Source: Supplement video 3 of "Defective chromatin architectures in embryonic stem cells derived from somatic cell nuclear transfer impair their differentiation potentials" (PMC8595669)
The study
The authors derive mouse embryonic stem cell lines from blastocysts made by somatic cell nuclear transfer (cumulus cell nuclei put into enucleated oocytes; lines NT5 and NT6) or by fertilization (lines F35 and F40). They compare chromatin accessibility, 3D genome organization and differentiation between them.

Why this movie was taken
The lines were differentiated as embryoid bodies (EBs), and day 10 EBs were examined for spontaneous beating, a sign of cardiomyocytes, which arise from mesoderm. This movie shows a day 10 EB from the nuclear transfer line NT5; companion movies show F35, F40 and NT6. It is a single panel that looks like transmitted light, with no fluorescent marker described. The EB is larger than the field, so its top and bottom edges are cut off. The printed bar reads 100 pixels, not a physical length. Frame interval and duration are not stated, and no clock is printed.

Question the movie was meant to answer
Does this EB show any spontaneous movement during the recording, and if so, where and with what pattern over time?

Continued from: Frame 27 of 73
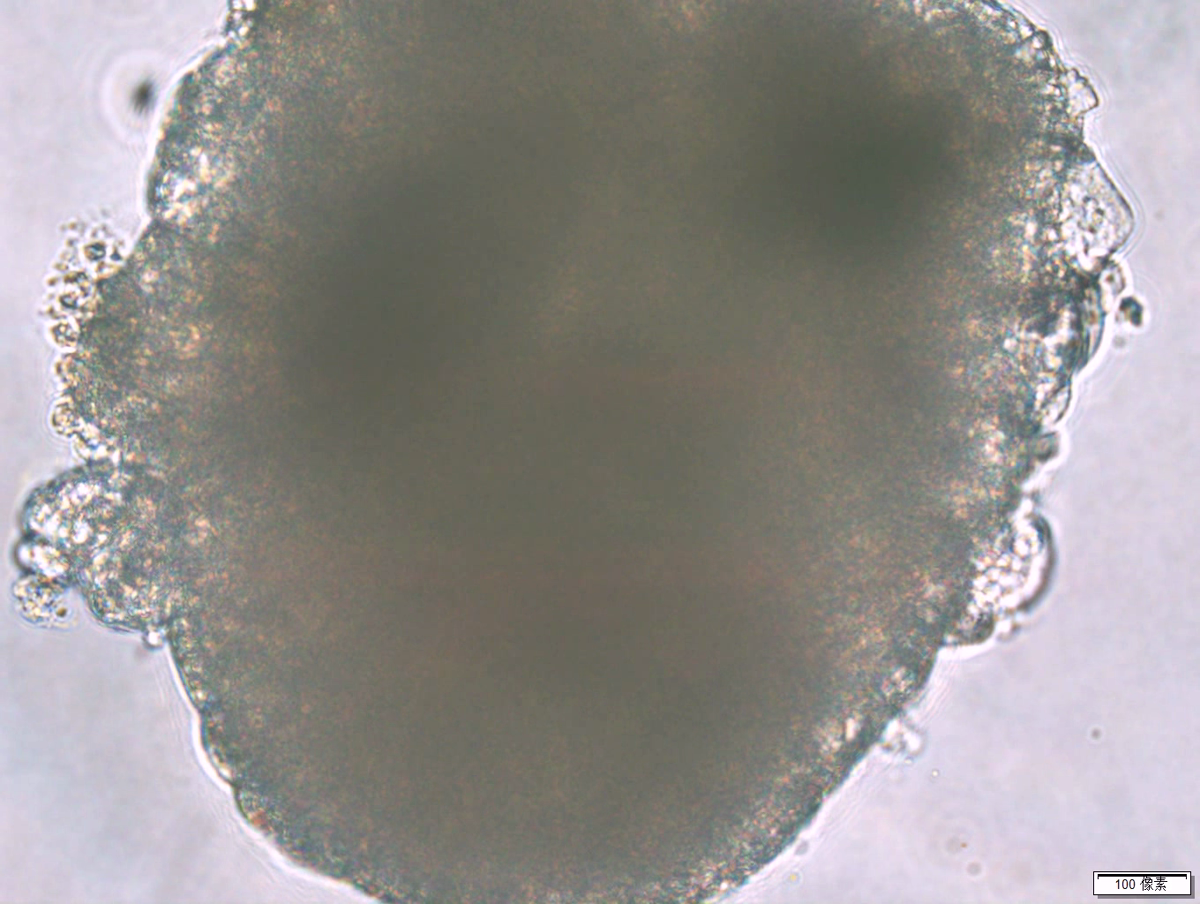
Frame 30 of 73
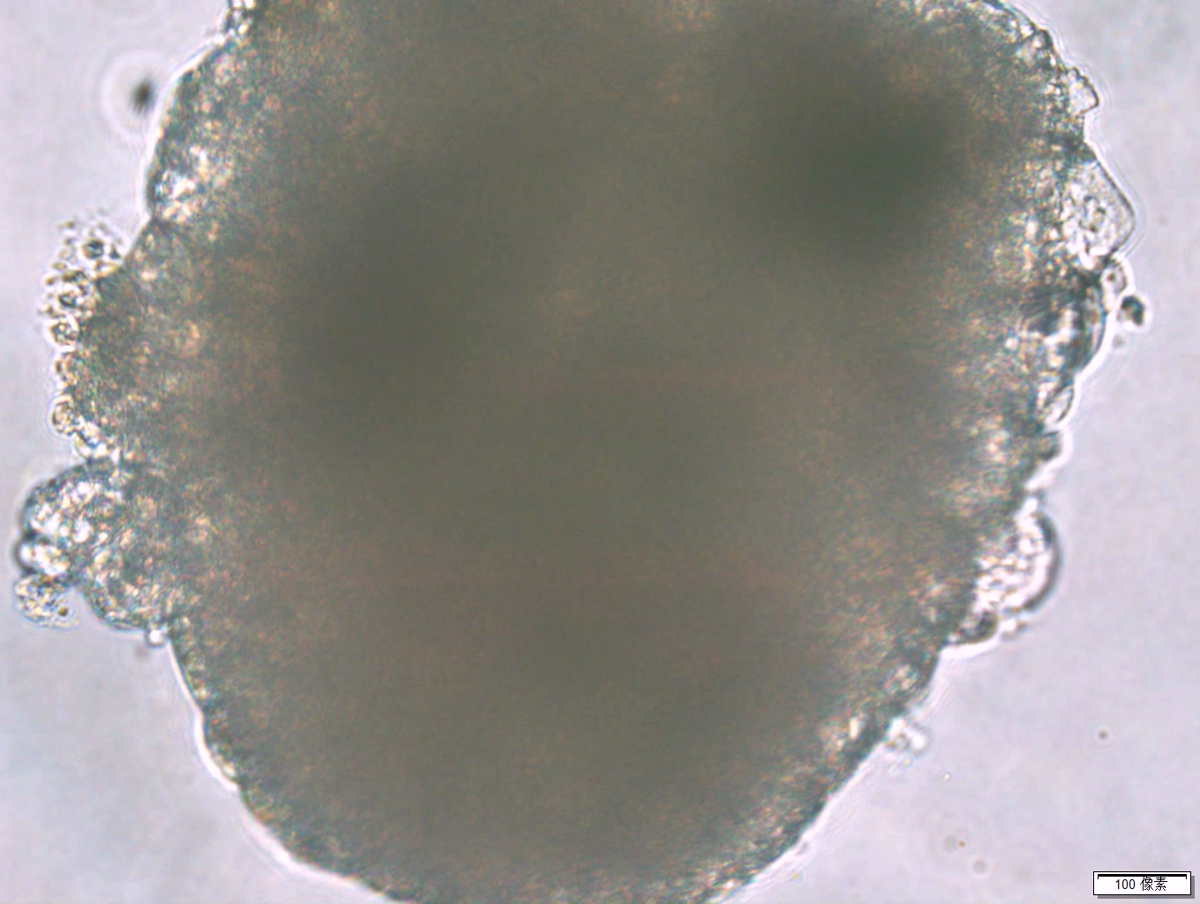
The EB is pulling a fifth time. The recoil of the fourth pull tails off over frames 28 and 29, and frame 30 then shows the lower left flank inward and upward and the vesicle-like outgrowth opposite outward, along the same path and at about four fifths of the previous displacement. The upper left cells again move outward and upward by a smaller amount.

Counted by frame number, this follows the fourth pull by only four frames. The pictures at frames 10 and 20 each filled a three-frame slot, however, and if frame 30 does too, it may have been taken nearer frame 32, about six frames after the previous peak. The short interval is therefore weak evidence for an early or extra impulse, and a steady pacemaker remains the simpler reading.

The free particle off the right flank moves outward slightly farther than the outgrowth, so a local current is not excluded. The upper left cells and the right flank moving in opposite directions still argue against flow across the whole field. Relaxation has not yet appeared.

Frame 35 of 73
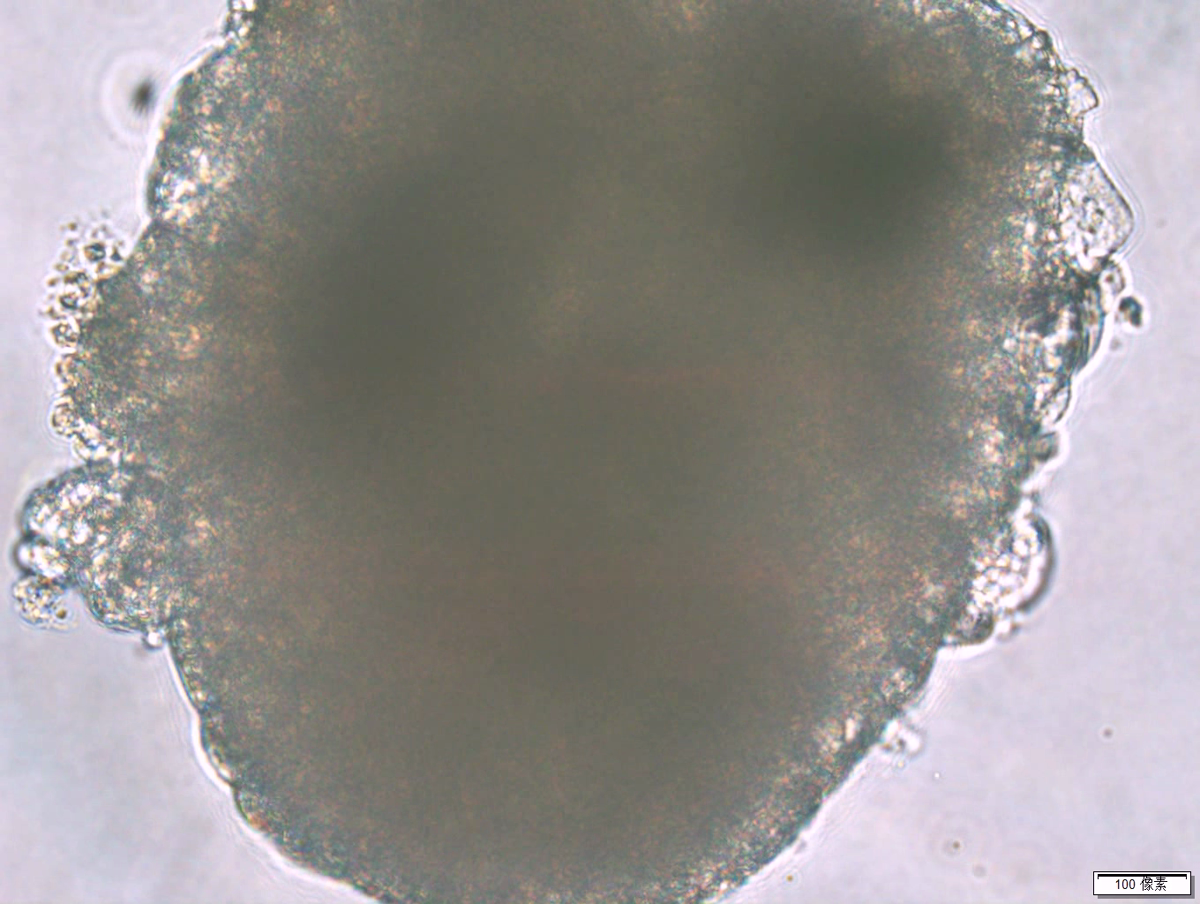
The fifth pull rises to its peak and releases, and it is a single beat. Frames 30 to 32 are one repeated picture, frame 33 is displaced slightly farther along the same path, and the tissue then recoils mainly in one step to frame 34 and rests by frame 35. The long displaced state is thus a held picture followed by the real peak, so it shows neither a prolonged contraction nor two quick beats. The upper left cells return with the rest of the rim, over a shorter distance.

The peak at frame 33 comes seven frames after the fourth, matching the two intervals before it. If hidden cardiomyocytes drive the motion, their pacemaker and calcium clearance are therefore behaving as in the earlier beats, and the abrupt recoil fits stretched tissue pulling back once force falls.

The free particle off the right flank ends farther outward while the outgrowth moves inward. This opposite motion argues against a current carrying both, although local return flow around the EB remains possible.

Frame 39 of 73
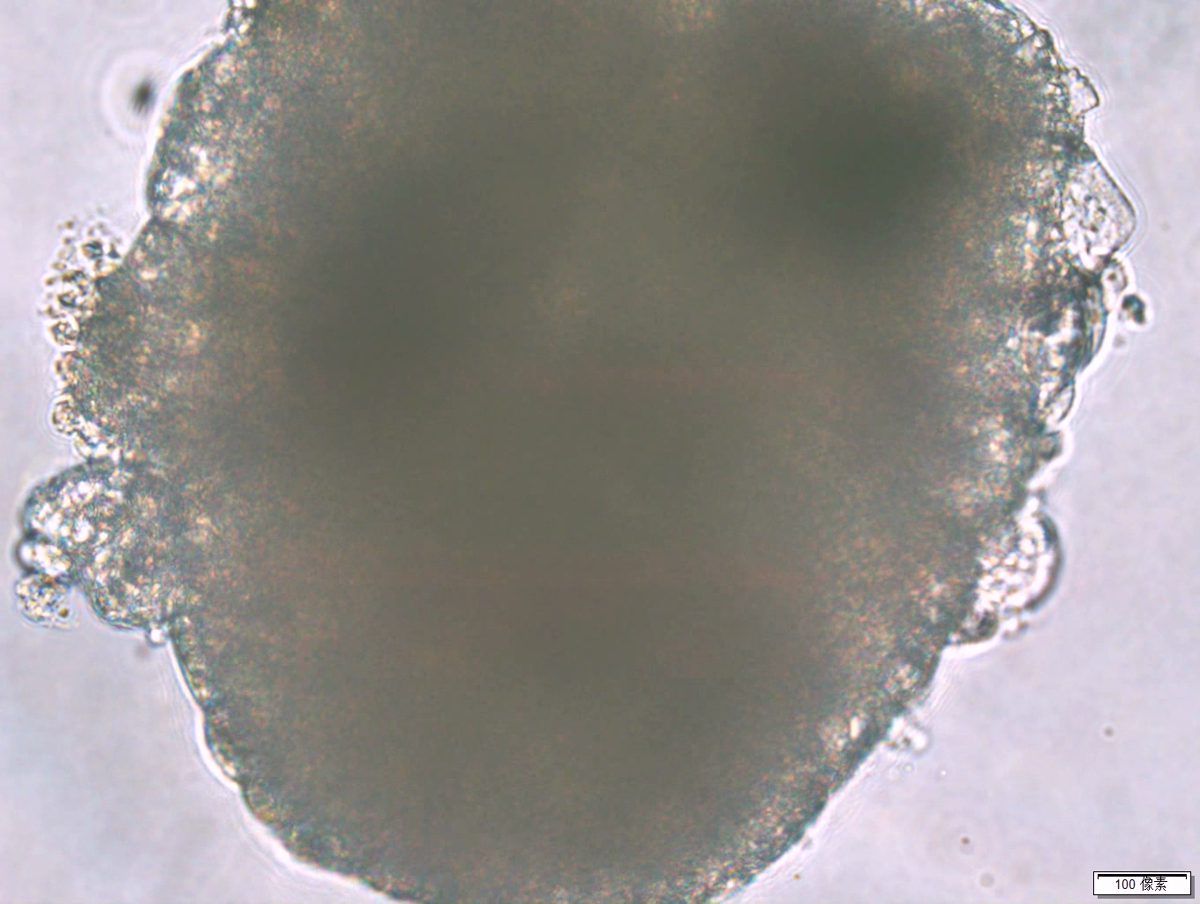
The EB is pulling a sixth time, after holding its resting position from frame 35 through frame 38. In the single step to frame 39, the lower left flank moves inward and upward and the vesicle-like outgrowth opposite swings outward with little change in shape, to nearly the full displacement of the largest pulls. The upper left cells move outward and upward by less than half as much, and the upper right margin shifts about as little.

This peak comes six frames after the fifth. With earlier spacings of about eight, seven, seven and seven, the intervals differ by about the one frame that sampling allows, so the rhythm looks close to regular. If hidden cardiomyocytes drive it, a quiet diastole of similar length again ends in abrupt activation.

The free particle off the right flank stays still during this pull, which argues against a broad current carrying the tissue. Relaxation has not yet appeared.

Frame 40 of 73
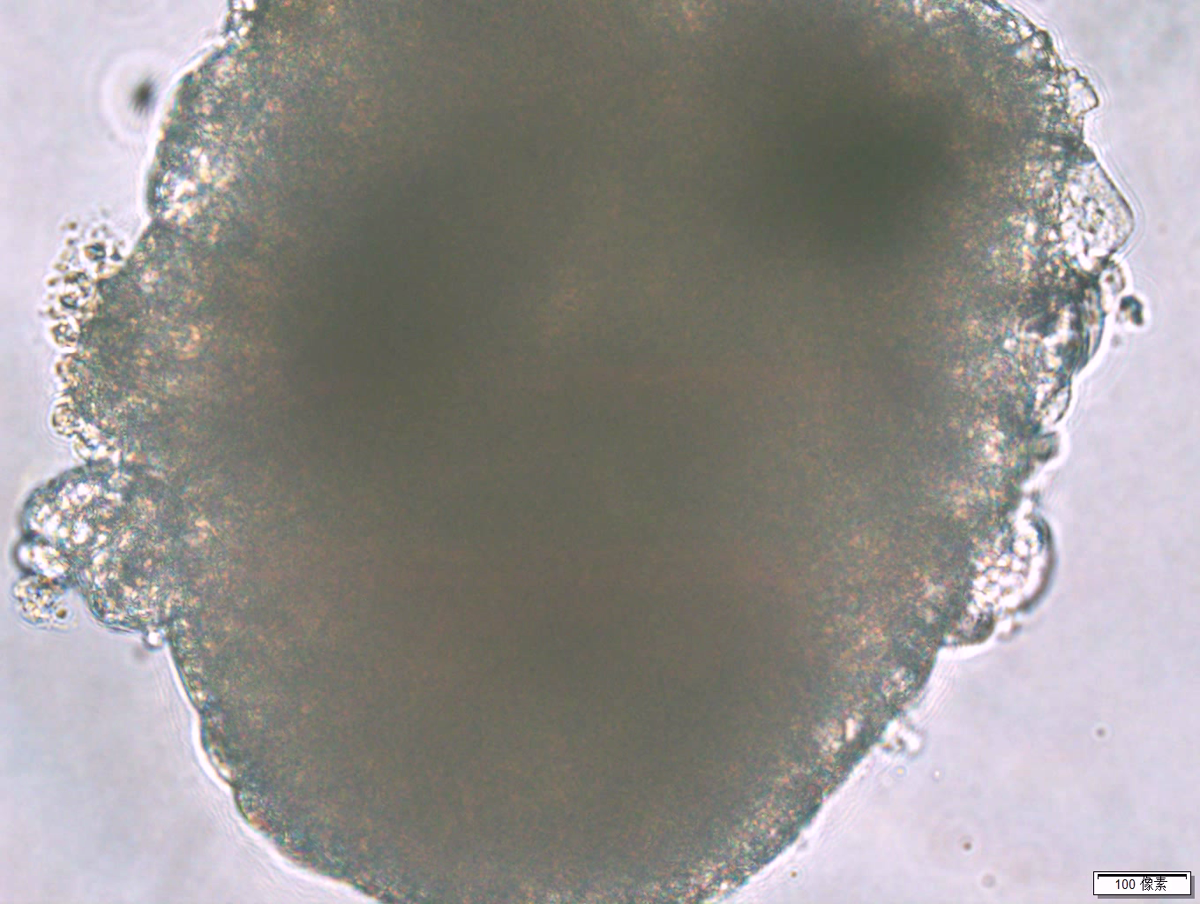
The EB has released its sixth pull, closing another out-and-back cycle along the same path. By the next picture the lower left flank has sprung outward and downward by about nine tenths of its displacement and the vesicle-like outgrowth opposite has swung back toward the core. The upper left cells settle inward and downward, and the upper right margin shifts least. Every tenth frame so far has stood for a three-frame slot, so if frame 40 does too, this recoil may have had up to three frame intervals and looks faster than it was.

If hidden cardiomyocytes drive it, calcium clearance and cross-bridge release end the beat as promptly as before, leaving several quiet frames before the next impulse.

The free particle off the right flank now moves inward farther than the outgrowth, so simple drag by the recoiling tissue does not fully explain it and a local flow is not excluded. Its stillness during the pull shows that such flow is not locked to the tissue's stroke.

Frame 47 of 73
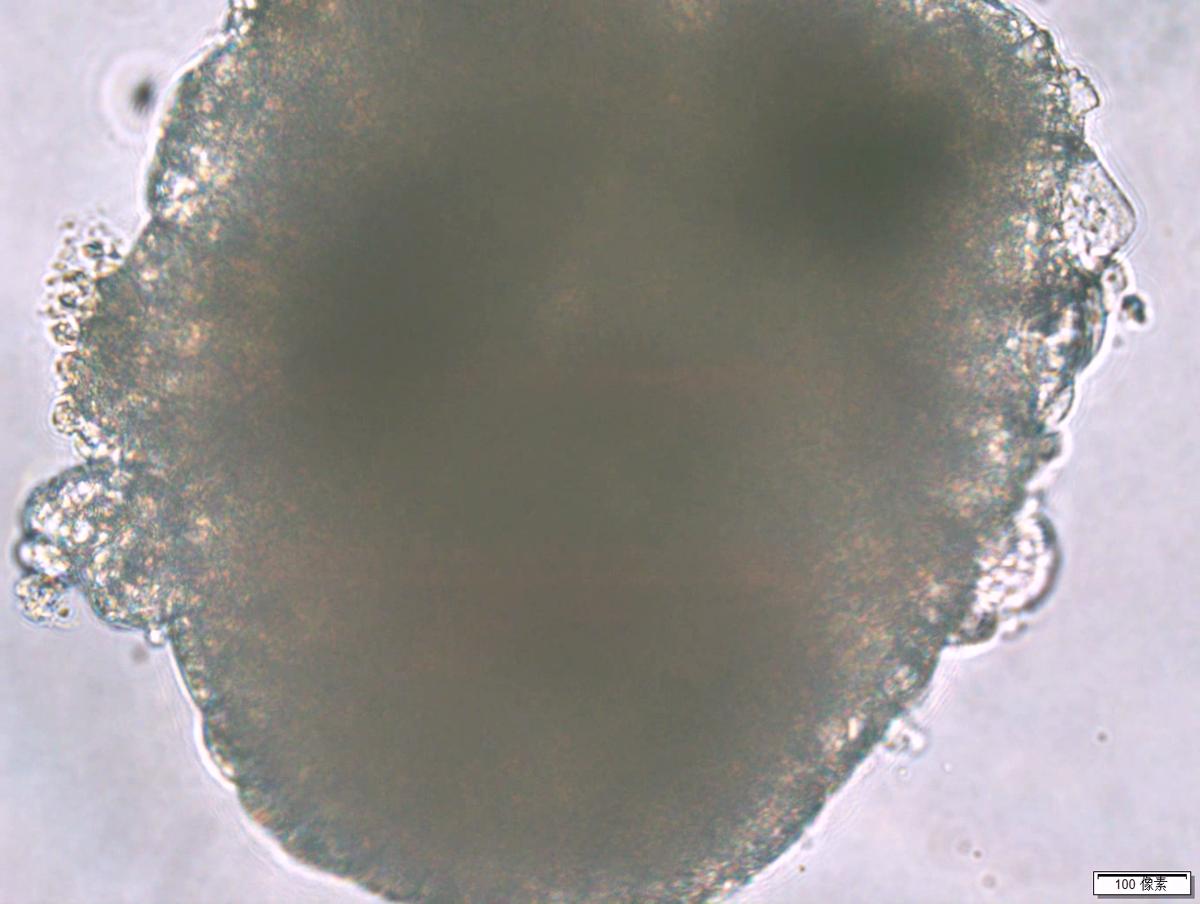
The EB is pulling a seventh time. It rests through frame 45 after the repeated picture at frames 40 to 42, starts to move at frame 46, and by frame 47 the lower left flank is clearly inward and upward and the vesicle-like outgrowth opposite outward. The displacement is about two thirds of the largest pulls; this may be a weaker beat or a peak that fell between frames. The upper left cells and upper right margin again move by smaller amounts, so the same attachments are being loaded.

The displaced frame comes eight frames after the sixth, and with onset already visible at frame 46 the true peak may lie a little earlier, close to the seven-frame cycle. If hidden cardiomyocytes drive it, a quiet diastole has again ended in activation on schedule.

The free particle off the right flank barely moves outward with the outgrowth, again arguing against a broad current. Relaxation has not yet appeared.

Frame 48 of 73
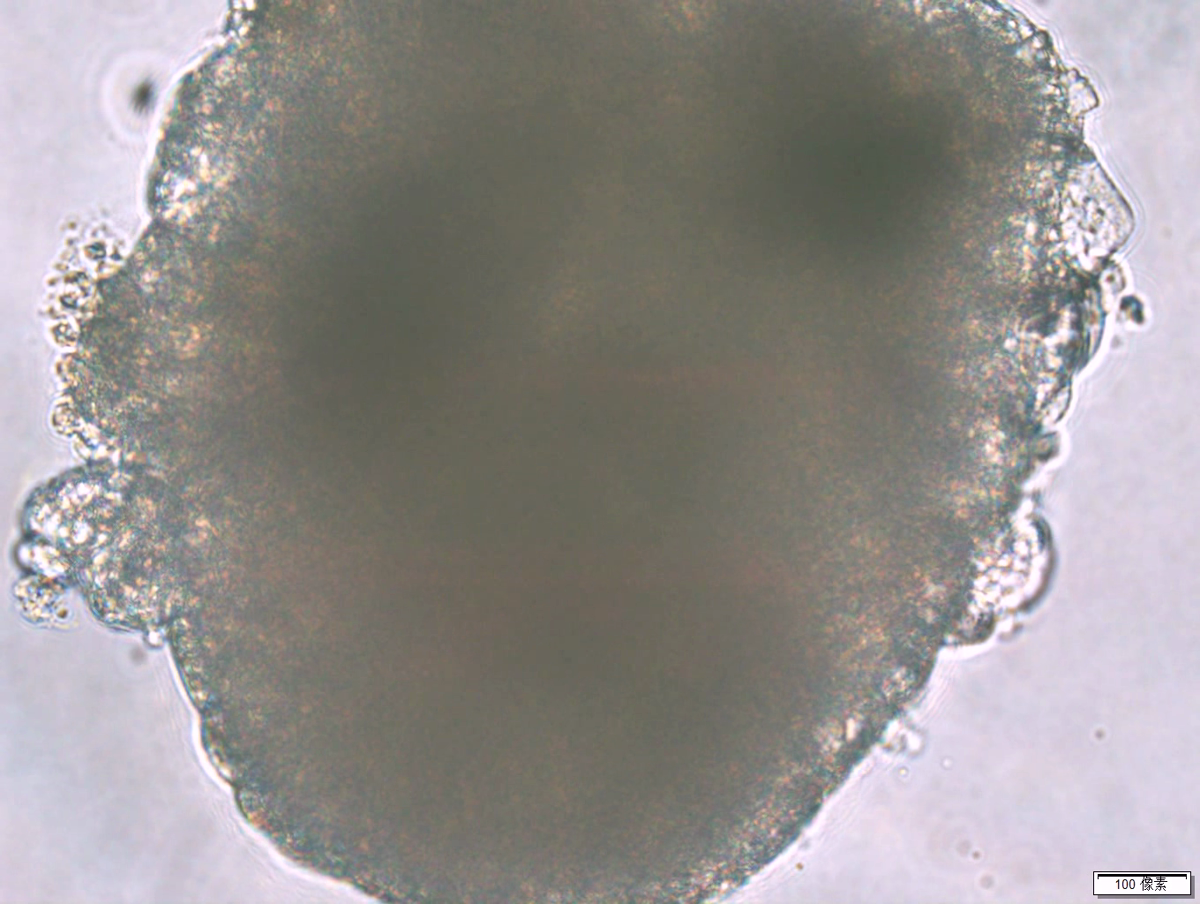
The EB is releasing its seventh pull along the same path. In this single step the lower left flank springs outward and downward by about three quarters of its displacement and the vesicle-like outgrowth opposite returns toward the core, while the upper left cells settle inward and downward over a shorter distance. The small bump above the outgrowth moves farther than the outgrowth itself, and the loose material below moves mainly inward. The whole right flank therefore swings back together, with no sign that the EB lengthens as it relaxes.

Onset, stroke and most of the recoil fit within three frames. If cardiomyocytes drive it, calcium clearance and cross-bridge release remain prompt, and the small residue is the tail of elastic recoil seen after earlier beats.

The free particle off the right flank moves inward nearly as far as the outgrowth and also upward, which fits medium dragged by the tissue, though a weak local current is not excluded.

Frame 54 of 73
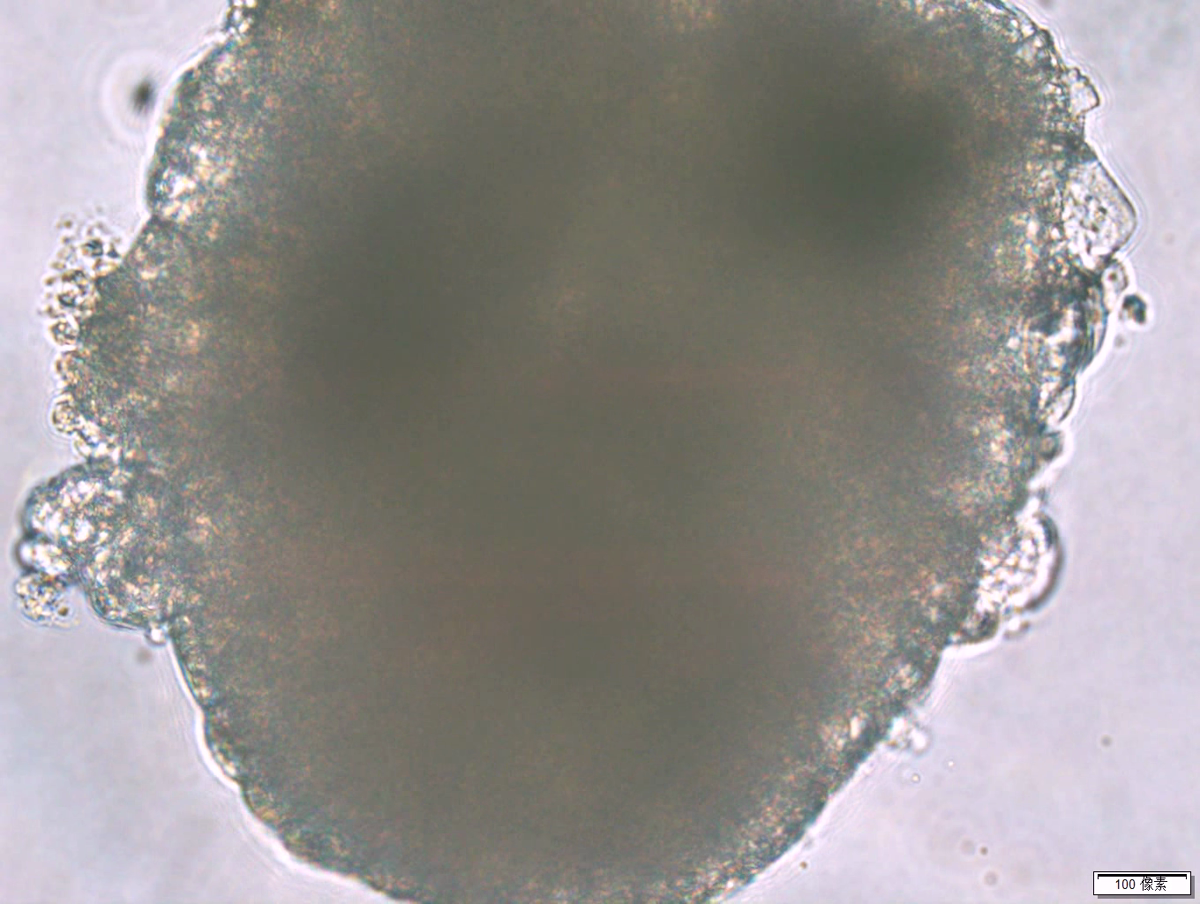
The EB is pulling an eighth time, seven frames after the seventh. The tail of the last recoil ends by frame 50 and the tissue rests to frame 52; it is already more than half displaced at frame 53 and reaches the full excursion at frame 54, with the lower left flank inward and upward and the vesicle-like outgrowth opposite outward. The upper left cells move outward and upward by less than half as much. This upstroke takes two frames and reaches the same maximum as the first and fourth pulls.

Peaks near frames 4, 12, 19, 26, 33, 39, 47 and 54 keep a spacing of about seven frames. If hidden cardiomyocytes drive the motion, one dominant pacemaker site firing steadily, with reliable spread through the patch, explains this better than missed firing or failed conduction.

The free particle off the right flank drifts outward and downward while the tissue rests, then moves only slightly during the pull. This mismatch argues against a current pushing both, and suggests slow drift in the medium separate from the abrupt tissue stroke. Relaxation has not yet appeared.

